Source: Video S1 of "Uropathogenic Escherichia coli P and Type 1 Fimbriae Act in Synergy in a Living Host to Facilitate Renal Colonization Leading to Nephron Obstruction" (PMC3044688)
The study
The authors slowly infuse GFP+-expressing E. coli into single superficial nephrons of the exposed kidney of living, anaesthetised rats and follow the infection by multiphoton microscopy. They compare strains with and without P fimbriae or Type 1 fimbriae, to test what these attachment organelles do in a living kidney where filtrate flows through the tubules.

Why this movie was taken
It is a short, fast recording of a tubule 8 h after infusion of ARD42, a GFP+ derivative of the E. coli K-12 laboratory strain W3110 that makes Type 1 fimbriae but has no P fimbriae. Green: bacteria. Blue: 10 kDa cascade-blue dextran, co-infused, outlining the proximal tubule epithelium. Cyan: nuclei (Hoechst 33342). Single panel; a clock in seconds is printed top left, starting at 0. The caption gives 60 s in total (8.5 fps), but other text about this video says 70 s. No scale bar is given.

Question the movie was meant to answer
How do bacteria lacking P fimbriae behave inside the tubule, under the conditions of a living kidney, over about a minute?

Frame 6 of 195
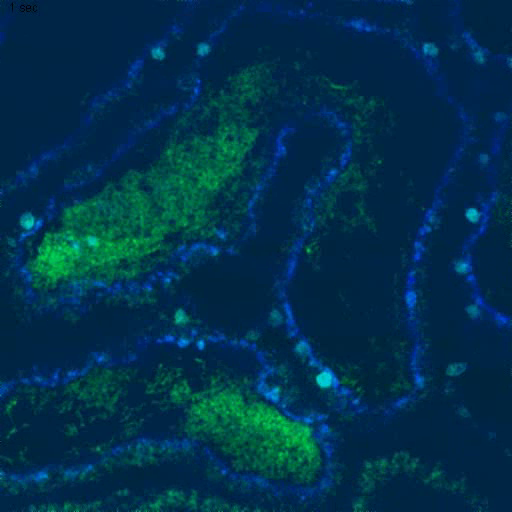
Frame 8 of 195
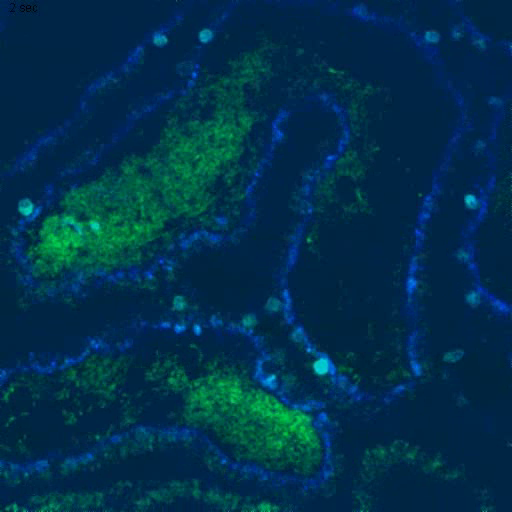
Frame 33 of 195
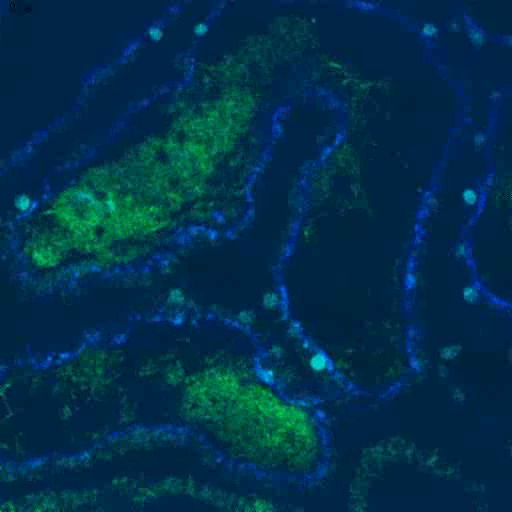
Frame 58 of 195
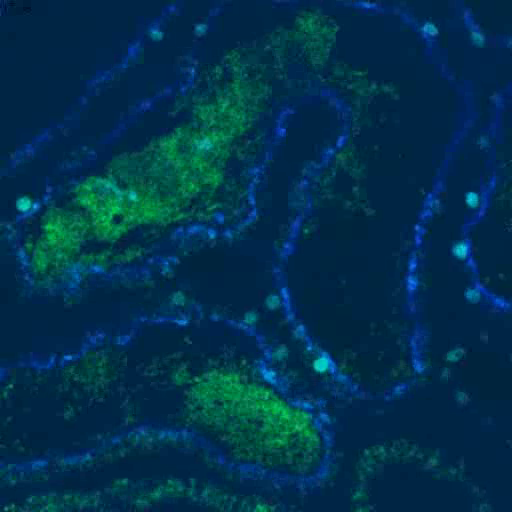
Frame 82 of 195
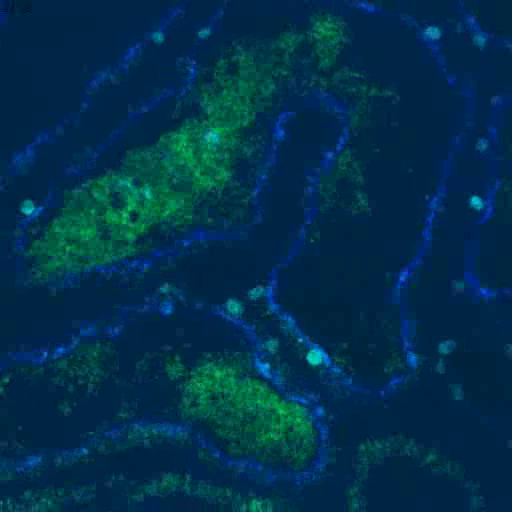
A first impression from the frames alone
Host-cell nuclei travel inside the bacterial plug. At least two nuclei, and a third from about frame 45, keep station with the surrounding bacteria while the wall nuclei stay behind. The third becomes very bright and compact. Their movement rules out ordinary wall nuclei. Leukocytes, shed epithelium or dying cells are inferred possibilities. Host cells or their debris could be part of what obstructs the tubule and binds the plug, which the background does not mention. The third nucleus's brightening may be focus drift, since some interstitial nuclei also sharpen during the recording.

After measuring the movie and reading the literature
Host-cell nuclei carried inside a moving bacterial plug
In one movie of a living rat kidney, a clump of bacteria sliding along a tubule carries at least one, probably two, DNA-stained host-cell bodies with it, but what kind of cells they are and whether they help hold the clump together cannot be told.

Does the bacterial plug that slides along this tubule hold only bacteria? In this movie it does not appear to. Both cyan structures in the larger plug (2 of 2) travel with the bacteria. What could not be tested comes first: there is no z-stack, cell marker, death dye or second ARD42 movie, so depth, identity and any mechanical role remain open.

After correction of the field shifts on the tubule wall, a round cyan object moves about 64 pixels between frames 41 and 193. Between frames 57 and 189 it moves (-47,+25); the bacterial texture around it, with the object masked out, moves (-47,+27); wall patches move 3 pixels or less. Bacterial signal bounds it in 7 or 8 of 8 directions in all 23 sampled frames. It is not a wall nucleus showing through.

The two nuclei described near the rounded end are better described as an arc and a dot on the edge of a rounded body, stable for about 100 frames. They travel about 70 pixels with their patch, although here the bacteria could not be measured apart from the arc. They may be one cell with lobed or fragmented chromatin, or dextran-laden debris.

The round object brightens 2.3-fold. Of 39 fixed spots, 4 also brighten more than 1.5-fold, at most 1.75-fold, so focus change may contribute. Its diameter grows as it brightens while the arc fades, which favours entry into the optical plane over condensation.

Shed epithelium and leukocytes are equally plausible. The paper names exfoliation in obstruction and immune infiltration by 24 h. The nearest other paper, in mice, shows neutrophils reaching infused tubules within hours, and pig histology shows neutrophils inside infected tubules.

The source text treats the mass as bacterial, but Figure S1B displays the object, unremarked. Figures 1 to 5 were viewed and do not address it. Strong ARD42 biofilm in vitro means host cells are not needed to explain a cohesive mass.

Neither other movie (0 of 2, a different strain, no flushed mass) holds an enclosed nucleus: none in S2's early frames, and in S3 at most 3 of 24 detected nuclei touch the margin of the green mass. The claim is therefore limited to one plug in one tubule. What is new is the measured joint transport; binding and blocking by host cells were not tested. A z-stack with neutrophil, epithelial and cell-death labels would decide identity.

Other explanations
(1) Wall or interstitial nuclei above or below the plug, about 3%: against, about 64 px travel with the bacteria while fixed nuclei stay. (2) Field drift or splice, about 1%: against, registered wall patches move 3 px or less in sum. (3) Dextran-laden membrane or endosome fragments: about 15% for the arc and dot, about 4% for the round object. For, the arc is not nucleus-shaped; against, cyan colour. (4) Hoechst-stained bacterial clump, about 4%: against, single, compact, nucleus-sized; not directly tested. (5) True condensation or dye uptake during the minute, about 10%: against, diameter grows with brightness and the arc fades. (6) Whole-field focus change explains the brightening, about 15%: for, 4 of 39 fixed spots rise more than 1.5-fold; against, most fixed spots fall or hold, and the largest rise is 1.75 against 2.3. (7) Host cells bind the plug or contribute to blocking the tubule: untested. Co-transport is not binding, and this mass is still moving.

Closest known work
Nearest: PMC3044688 (source, opened): same movie; moving mass reported, nucleus visible in Figure S1B but unremarked, exfoliated cells proposed in obstruction. PMC6916672 (opened, passages): intravital mouse kidney, one tubule infused with UPEC; labelled neutrophils move to the site within hours, bacteria are cleared as neutrophils become GFP-positive. Same approach; species and strain differ, and the passages read do not describe nuclei travelling in a luminal plug. PMC2928766 (opened, passages): pig pyelonephritis, fixed tissue; tubules dilated with suppurative exudate, intratubular neutrophils and E. coli. Same composition, no dynamics. PMC7875428 (opened, passages): intratubular UPEC colonies in mouse collecting ducts at 5 days; host nuclei moving in them not described in those passages. Left as new: measured joint transport of 2 cyan structures and surrounding bacteria in one tubule at 8 h.

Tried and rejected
Whole-frame blue registration gave jumps from block artefacts; wall template matching replaced it. Controls int1 and int2 hopped between nuclei and r1 missed its nucleus, so 39 fixed spots were measured instead. The earlier statement that reference nuclei do not brighten was too strong: 4 of 39 do. Tracking green with the object included is circular, so it was masked out; the arc has no masked equivalent. The first blob count in S2 and S3 had no positive control and was replaced. Colour ratio does not separate host cell types. The clock is illegible in later frames, so no speeds are given.

